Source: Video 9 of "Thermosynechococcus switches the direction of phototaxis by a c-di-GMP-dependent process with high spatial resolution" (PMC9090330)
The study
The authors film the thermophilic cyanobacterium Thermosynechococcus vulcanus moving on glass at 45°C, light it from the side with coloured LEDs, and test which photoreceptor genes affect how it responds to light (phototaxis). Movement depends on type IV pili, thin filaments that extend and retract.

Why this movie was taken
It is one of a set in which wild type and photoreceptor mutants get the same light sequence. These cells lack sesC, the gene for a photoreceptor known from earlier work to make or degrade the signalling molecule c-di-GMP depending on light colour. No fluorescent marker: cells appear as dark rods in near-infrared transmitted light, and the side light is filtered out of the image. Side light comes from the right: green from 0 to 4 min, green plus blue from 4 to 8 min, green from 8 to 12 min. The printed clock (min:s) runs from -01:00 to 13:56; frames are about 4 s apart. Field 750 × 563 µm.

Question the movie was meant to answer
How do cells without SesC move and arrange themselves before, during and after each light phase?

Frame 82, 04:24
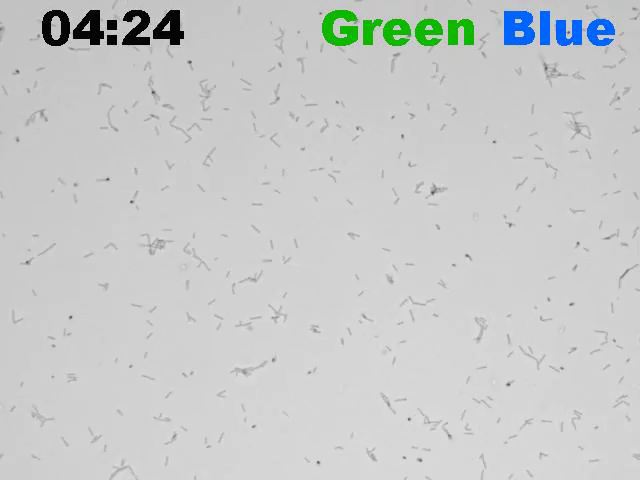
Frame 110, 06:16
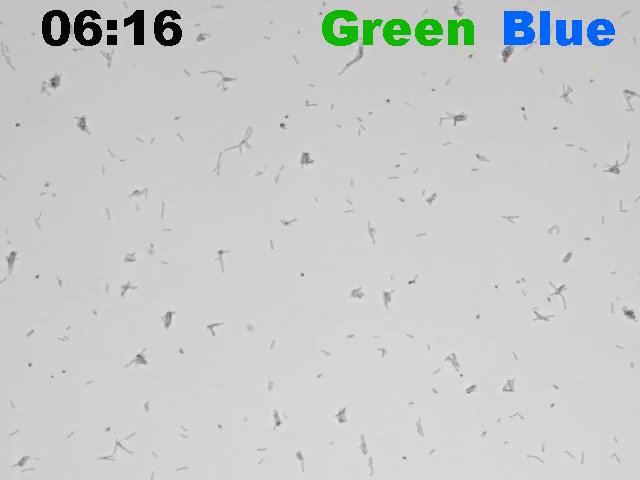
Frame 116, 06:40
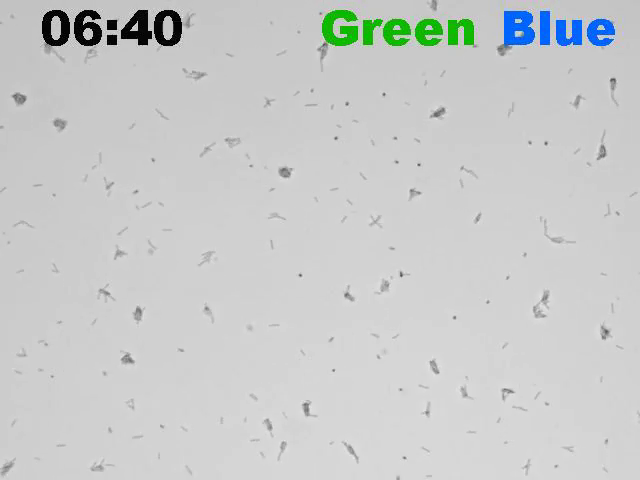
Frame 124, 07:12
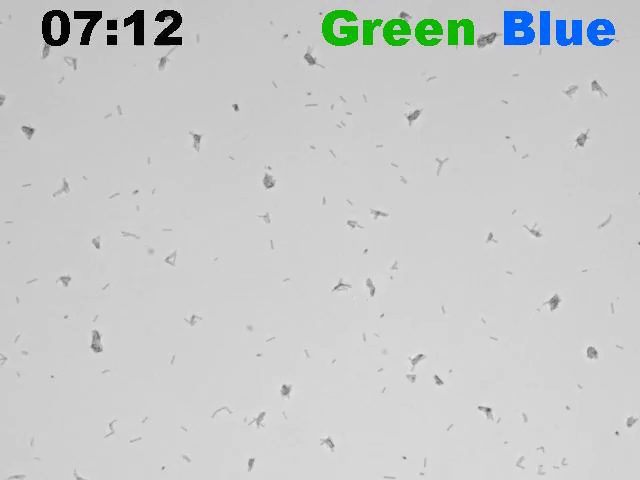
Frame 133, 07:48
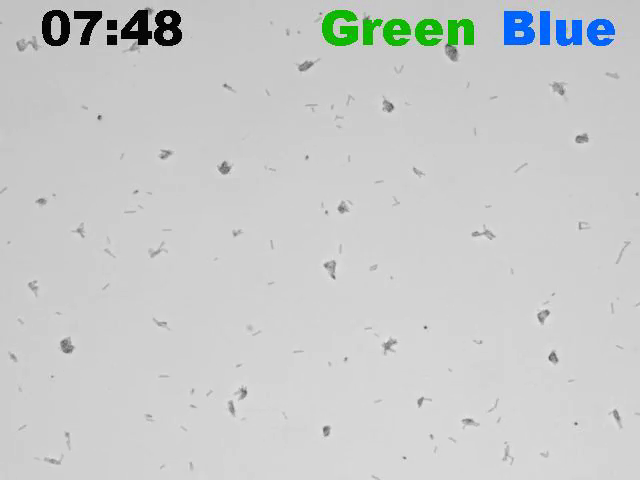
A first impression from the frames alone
Blue changes how tightly ΔsesC cells adhere without changing their direction. Frames: groups are loose late in green, pack into dark clumps under green plus blue, and fall apart under the following green. The heading away from the lamp persists in all three phases. In the companion wild type, direction changes with blue. Inference: adhesion and the sign of phototaxis may respond to different c-di-GMP thresholds or pools. In ΔsesC the direction would be locked while another blue/green system (possibly SesA and SesB, known from other work) still controls grip between cells.

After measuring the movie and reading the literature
Bacterial clumps loosen while cells keep fleeing light
In one movie of cyanobacteria lacking the light sensor SesC, clumps formed under added blue light fell apart within about two and a half minutes of returning to green, yet the remnants kept moving away from the lamp, whereas wild-type clumps turned back toward it.

One limit comes first: there is one movie per mutant, no ΔsesC control with longer blue or blue followed by dark, and no c-di-GMP measurement in ΔsesC or ΔsesB. What follows is a behaviour seen once; its cause is untested.

Cells lacking SesC pack into dark clumps when blue is added to green and come apart after blue is removed. The dark share of cell area rises from 0.04 to about 0.30, peaking a minute after blue ends, and returns to 0.04 by 11-12 min. Of the clumps followed through this period, 11 of 11 loosened and 11 of 11 remnants kept moving away from the lamp (7 of 19 eligible clumps were not read). Close-ups show clumps splaying into chains and single cells. A smaller burst of packing also follows the first green onset, so packing is not unique to blue.

The claim that direction never changes is too strong. Late in first green, singles show no clear net heading (-3.9 µm/min, 45% of 353 segments toward the lamp) and clumps slow to -17. Blue sharpens these to -19 and -42. In second green they remain biased away (-15 and -35). Net motion stops in the dark, excluding drift or flow.

The companion movies qualify this. ΔsesA keeps heading toward the lamp without dark clumps, though its grouping rises mildly in blue. Wild-type clumps also begin to loosen shortly before they turn back at about 9 min, so ΔsesC resembles a normal response stalled halfway. ΔsesB differs: its clumps turn back (+21 at 10-12 min) while about nine very heavy compact ones per frame persist. Its singles do not clearly reverse, and its clumps loosen partly.

The paper already reports that ΔsesC does not return, that ΔsesB clumps persist, and a model in which SesA makes c-di-GMP and SesB and SesC remove it. High c-di-GMP strains flee green alone. The simplest account, inferred, is that the signal in ΔsesC falls far enough to relax grip but not to flip heading. ΔsesB then needs clump size, matrix, history or separate pools as well.

Left as new is the measured loosening of ΔsesC clumps without reversal, and its contrast with ΔsesB clumps. The paper's 2-minute ΔsesC rose plot points toward the lamp, unlike its kymograph and my tracks; this is unresolved. I rate it a modest new case within a known system. The deciding test is replicate movies at matched clump size, with a blue-then-dark arm and a c-di-GMP reporter.

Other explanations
1) Separate c-di-GMP pools for adhesion and direction (first reader): fits ΔsesB against ΔsesC, untested; about 15%. 2) Direction locked in ΔsesC, blue changing only adhesion: against, singles go from -3.9 to -19 with blue and Fig. 3B plots positive displacement in green; about 5%. 3) Clumping by encounter: may aid formation, but does not explain loosening during continued movement, and WT clumps in blue alone with no consistent net heading; about 10% as main cause. 4) Elapsed time, light-onset adaptation, or blue removal rather than green: green onset gives a packing burst, and WT on/off dark share falls after light off (0.229 to 0.133), so green may not be needed; about 15%. Drift and flow are excluded. Relaxed linking can mismatch and pulls single-cell means toward zero.

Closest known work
Nearest: PMC9090330, the source (opened in passages and figures). Same movie; reports no return in ΔsesC, lasting ΔsesB clumps, fast blue microcolonies, WT dispersal in minutes, and that microcolonies do not hinder directed movement. Left as new: measured loosening of ΔsesC clumps without reversal, and its contrast with ΔsesB. PMC5871770 (opened in passages): same receptors and messenger control slow cellulose-dependent aggregation at 31 °C; no heading. PMC12288463 (opened in passages): PilB needed for microcolonies; nothing seen on separating grip from heading. PMC8609350, PMC5340875: search results only. PMC10124867 was not openly available. Enomoto 2015 on ΔsesB and ΔsesC aggregation was not found by search and not read, so novelty against it is unchecked.

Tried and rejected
Results against or limiting the reading. ΔsesB singles do not clearly reverse at 10-12 min (+2.5 [-5.1,+10.2], n 176); only clumps do (+21 [16,27], n 233), so I no longer say ΔsesB cells turn back. ΔsesB clumps loosen partly (dark share 0.40 to 0.30, then about 0.15 after light off), and its 4000-8000 mass bin falls from 7.2 to 2.0 per frame before rising to 4.5; loosening and merging cannot be told apart. Size matching is only by bin: above 8000, ΔsesC goes 4.8 (9-9.5 min) to 0.1 (10.5-11), ΔsesB 11.1 to 9.4, but ΔsesB may be larger within that open bin. ΔsesB also packs briefly and heads away just after first green onset (clumps -11). Densities differ between strains.
Methods: a check gave no output. Strict linking lost fast cells, giving late first-green singles of -0.3 to -2.2; its clump signs agree with later tracking. Cross-correlation gives -22 to -40 late in first green, probably weighted by clumps, so it does not confirm the near-zero singles. In Video 6 my 4 s spacing appears too long (phases last about 5 min on that axis instead of 4), so its times are stretched and its speeds too low; signs and order stand. It also has a near-repeated frame.

